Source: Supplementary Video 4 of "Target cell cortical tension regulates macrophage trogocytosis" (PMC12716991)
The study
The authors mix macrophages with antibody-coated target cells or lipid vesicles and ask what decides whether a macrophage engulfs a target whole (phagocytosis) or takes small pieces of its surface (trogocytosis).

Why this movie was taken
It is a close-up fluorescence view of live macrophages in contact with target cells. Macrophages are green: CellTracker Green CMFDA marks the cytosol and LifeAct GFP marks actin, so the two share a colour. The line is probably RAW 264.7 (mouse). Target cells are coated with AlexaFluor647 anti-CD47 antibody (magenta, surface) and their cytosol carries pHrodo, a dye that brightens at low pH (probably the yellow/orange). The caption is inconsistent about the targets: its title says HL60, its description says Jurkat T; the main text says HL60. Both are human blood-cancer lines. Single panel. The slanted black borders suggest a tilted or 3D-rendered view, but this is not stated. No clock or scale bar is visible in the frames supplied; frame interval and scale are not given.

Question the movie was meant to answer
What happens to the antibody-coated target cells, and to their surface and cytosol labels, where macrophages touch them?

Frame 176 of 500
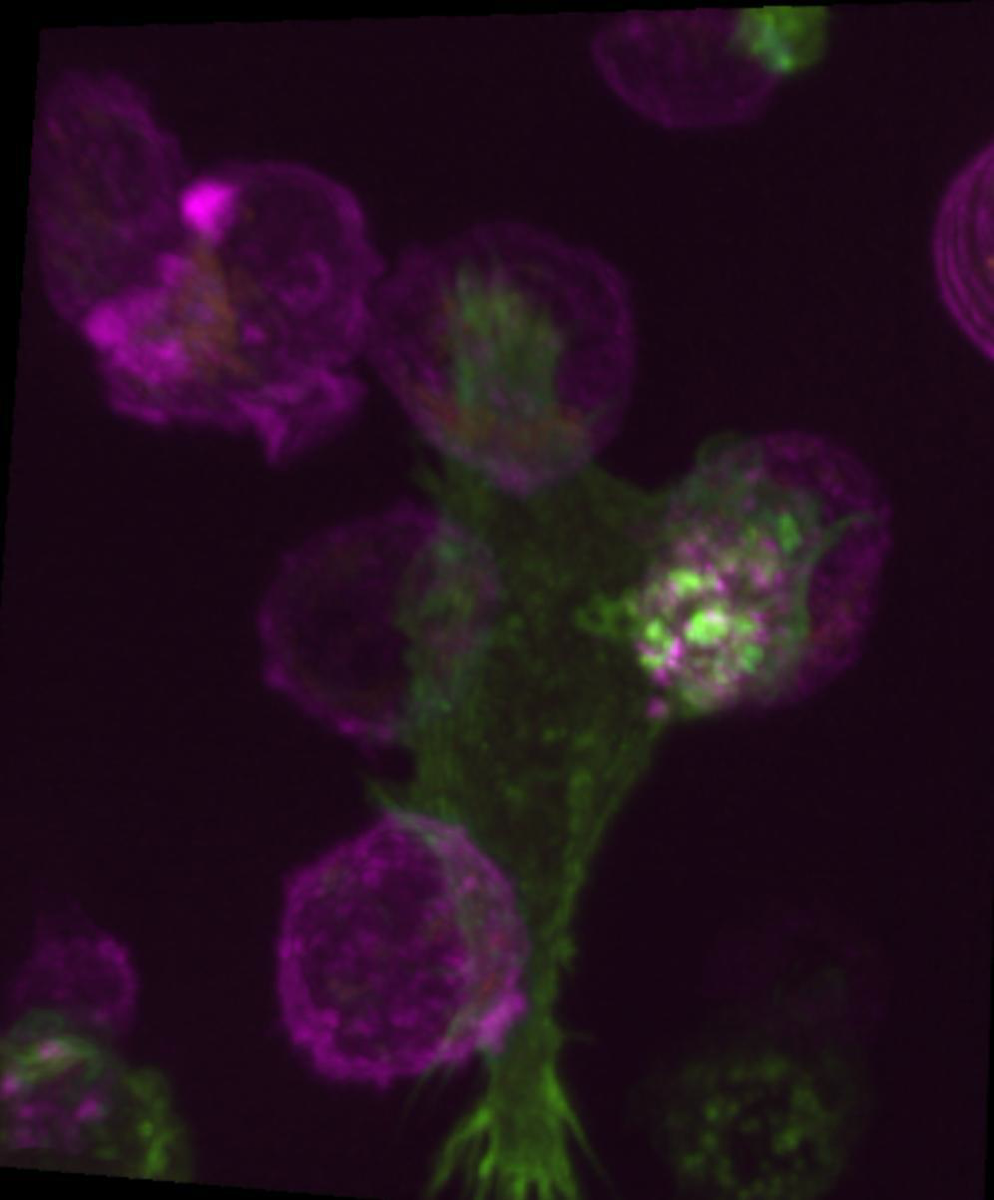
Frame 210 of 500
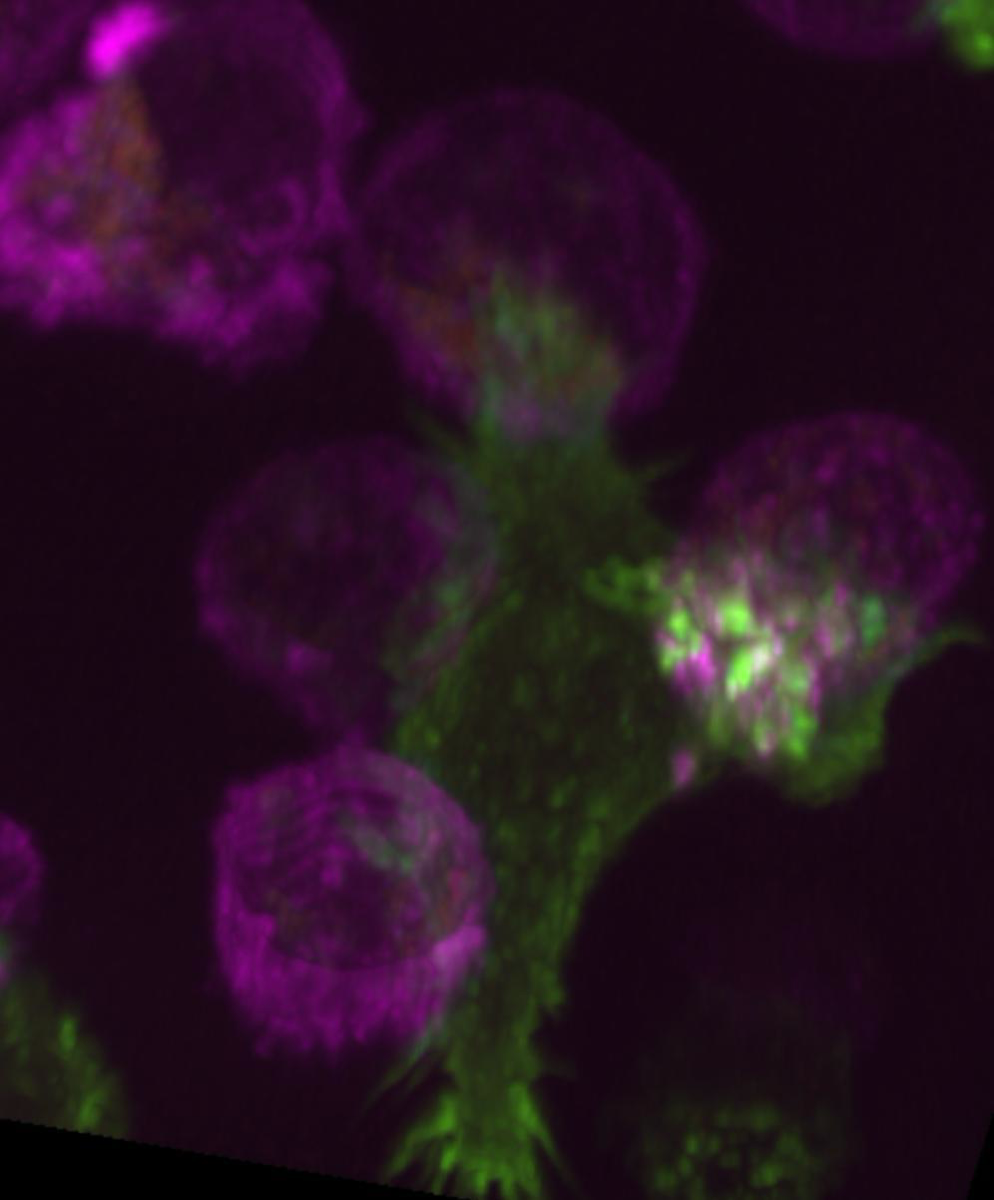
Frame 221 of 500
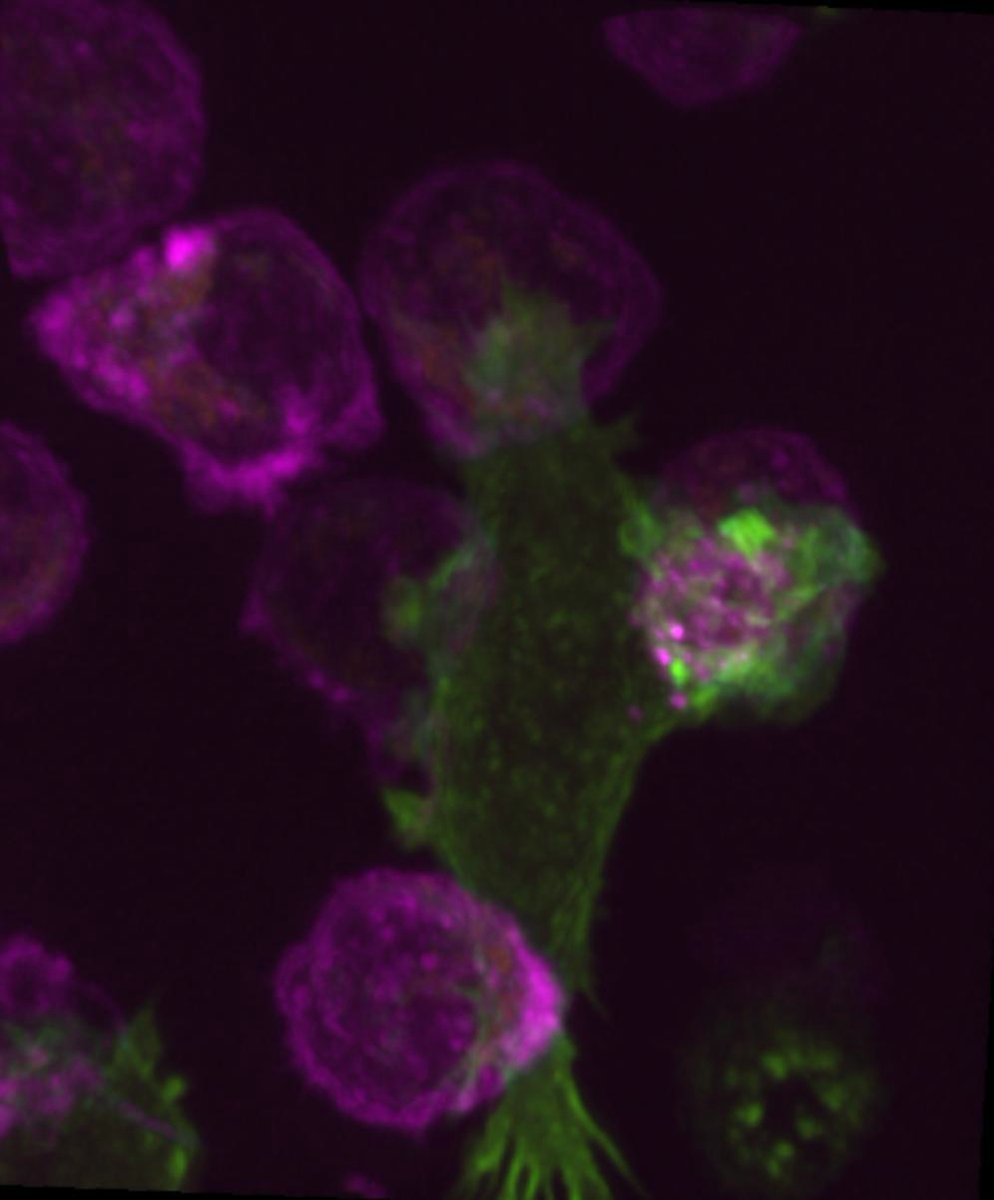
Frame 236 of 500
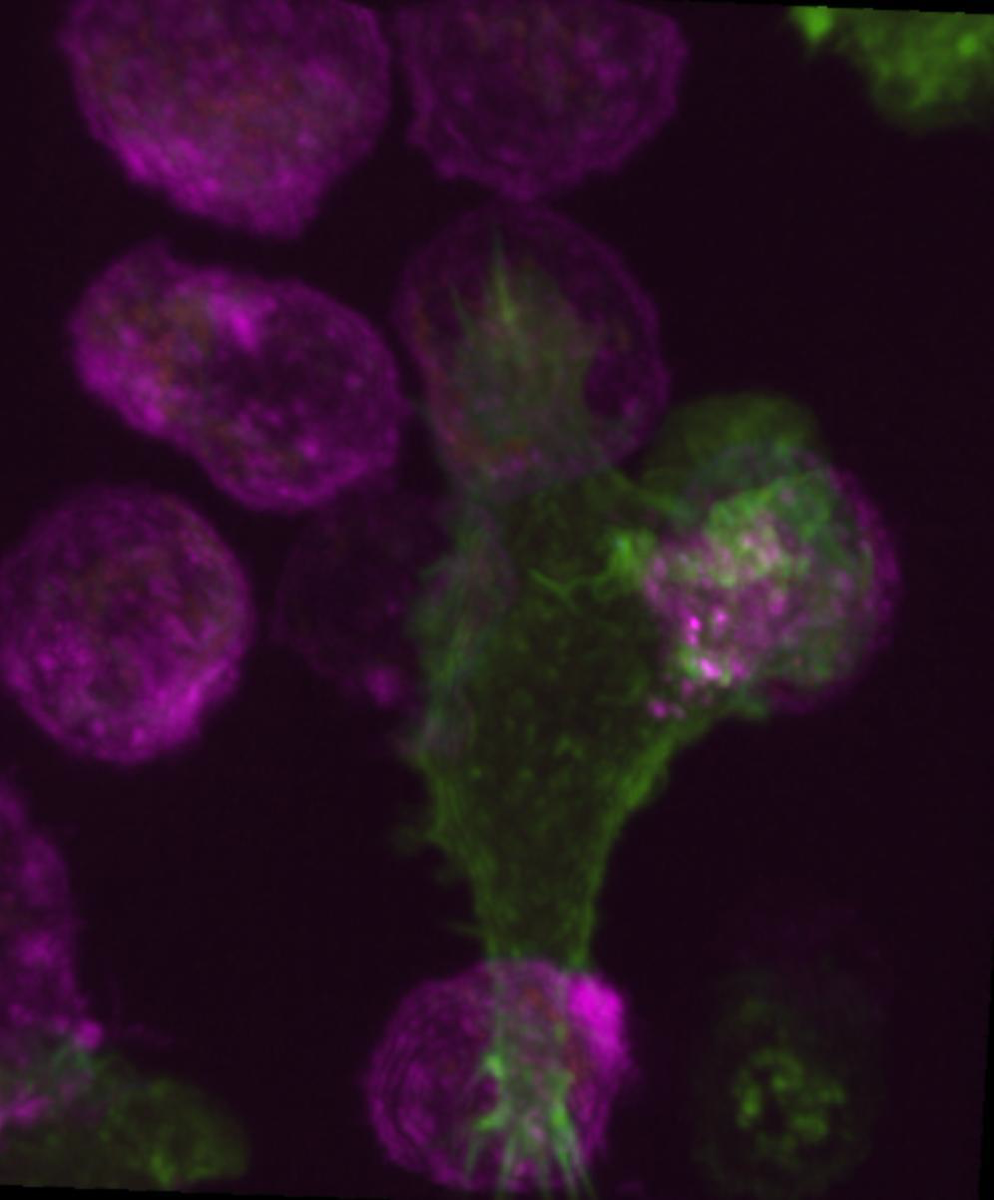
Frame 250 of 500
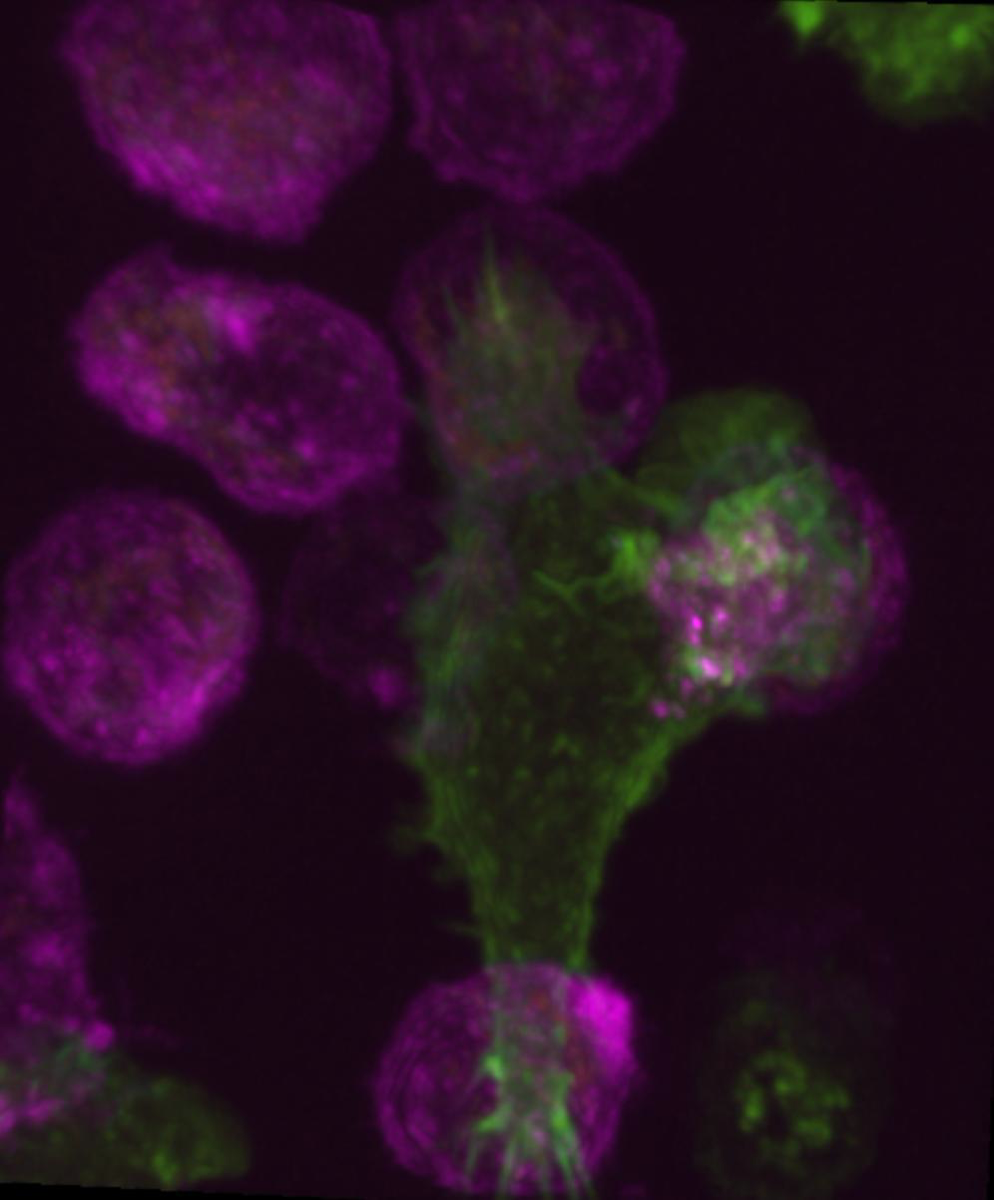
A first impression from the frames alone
One macrophage confines biting to a single lateral site while two other long contacts stay nearly bite-free. Seen: the lateral contact packs actin spots and rings between anti-CD47 clumps and later has antibody dots beside it. The broad-end fan covers part of another coated target from about 171 to 461 without comparable antibody clumping. The retraction-fibre end overlaps the patched target from about 236 to 452, also without dots streaming from it. Inference: all three contacts share one cell's Fc receptor supply and signalling state, so antibody presence and contact time alone do not predict biting. A local factor may decide it: which macrophage domain makes contact, target tension, or a self-reinforcing actin/Fc receptor zone that outcompetes other sites. The two quiet targets could instead lie above or below the macrophage without true adhesion.

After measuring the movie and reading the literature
One macrophage visibly bites one of four targets
A macrophage that overlaps four antibody-coated cells shows clear biting at only one of them, the one its actin has climbed, but whether it truly grips the other three cannot be settled from this movie.

One macrophage overlaps four antibody-coated targets, and clear biting is seen at one of the four. What cannot be tested should come first: the movie does not resolve membrane contact, Fc-receptor engagement or target tension, so the reason for the difference is inference from one cell.

The contrast itself is strong. At the bitten target, antibody texture within the overlap is 2.06 times that of the rest of the same target and green signal is 1.74 times the macrophage body. At the fan, left-flank and rear targets texture is 1.09, 1.12 and 1.15, and green 1.12, 1.21 and 1.27. Dots beside the bitten target rise from 0 to 10-14 in the last volumes.

It is not a clean zero elsewhere. That dot count ignored dots within target outlines. When these are counted, the fan target has slightly more dots inside its overlap than outside in 13 of 18 volumes, 1.41 against 0.77 per 10,000 pixels. Dots spreading from the bitten site could explain this, as could rare biting. Late crops of the rear target show green hooks and an actin ring beside a magenta bleb.

Two points of the original reading need correction. The film stretches about 29 volumes over 500 frames. And the fourth target, on the opposite flank, was omitted: it met early ruffles yet was not visibly bitten, so a flank position is not enough.

Camera-swing parallax shows green climbing to about 0.9 radius at the bitten target and lying near the bottom of the fan and rear targets. Few points support the fan value, and one swing disagreed and was set aside.

I favour, at about 50%, overlaps that never matured into strong contacts. The left target faces the macrophage with a third of the antibody, and the fan target has roughly 60%. The paper's titration is steep in antibody density, and only about 23% of macrophages bite HL60 cells in Fig. 2a, so unbitten neighbours are expected. Against this, the rear target is at least as bright as the bitten one, and the fan target is the least mobile of the four, so it is not obviously loose; only the rear target moves more than the rest. Competition between sites remains at about 10%.

The source figures opened and Supplementary Note contain no within-cell comparison. The nearest opened paper, PMC3022012, shows RAW cells biting many targets at once and an antibody-depleted end escaping capture. What remains new is one measured example of uneven engagement. The three other movies cannot test it.

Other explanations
1. Macrophage domain (flank permissive, front and rear not), 0.12. For: the bitten site is a flank. Against: of 2 flank targets only 1 is bitten; L met early ruffles (98th percentile green 3.9x body at frame 16; R 2.3x). L is dimmer, so this weakens the rival without excluding it.
2. Self-reinforcing actin/Fc-receptor zone outcompeting other sites, 0.12. For: R matures first, X is bright yet quiet. Against: no reporter; published RAW cells bite many targets at once.
3. Target tension or state, 0.12. For: it is the paper's main variable (Fig. 2). Against: unmeasured here.
4. No touch at U and X, projection only, 0.08. For: projected view; few U depth points. Against: target equators at about 0.8-1.0 radius put their bottoms near the macrophage sheet.
5. Low-rate biting at U or X below detection, 0.06. For: U dot excess, late X crops. Against: no local antibody clumping at U.

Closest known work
PMC3022012 (opened in passages): live RAW264.7 trogocytosing rituximab-coated Ramos cells. Same: macrophage line, antibody concentrated at the interface, submicron puncta that later spread, antibody-rich uropods, several targets on one RAW cell; the Video S5 legend says an antibody-depleted end was not captured, resembling L. Differs: there one RAW cell bites many targets at once; here 1 of 4 is visibly bitten. What is left as new: a measured within-cell contrast that includes a bright but quiet target (X), in one cell.
PMC12716991 (source, opened): density and tension model, no within-cell comparison.
PMC11838726 (preprint of the source) and PMC12869388 (simulation): search hits only, not opened.

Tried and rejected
Frame number as time: rejected. Dot count outside target discs as sole evidence: insufficient, so dots within outlines were counted; this went partly against me at U. Mobility as proof of loose contact: fails for U, suggestive for X only, L fits noisy. Domain as sufficient cause: weakened by L. Antibody level as sole cause: fails for X. Source of late dots near U and L: cannot be assigned. Depth: first run crashed; sequences C and D are reported, E is discordant, A and B were not carried to the final fit, and B gave R green at and below the plane level in a tilted frame. Literature searches gave no closer paper.

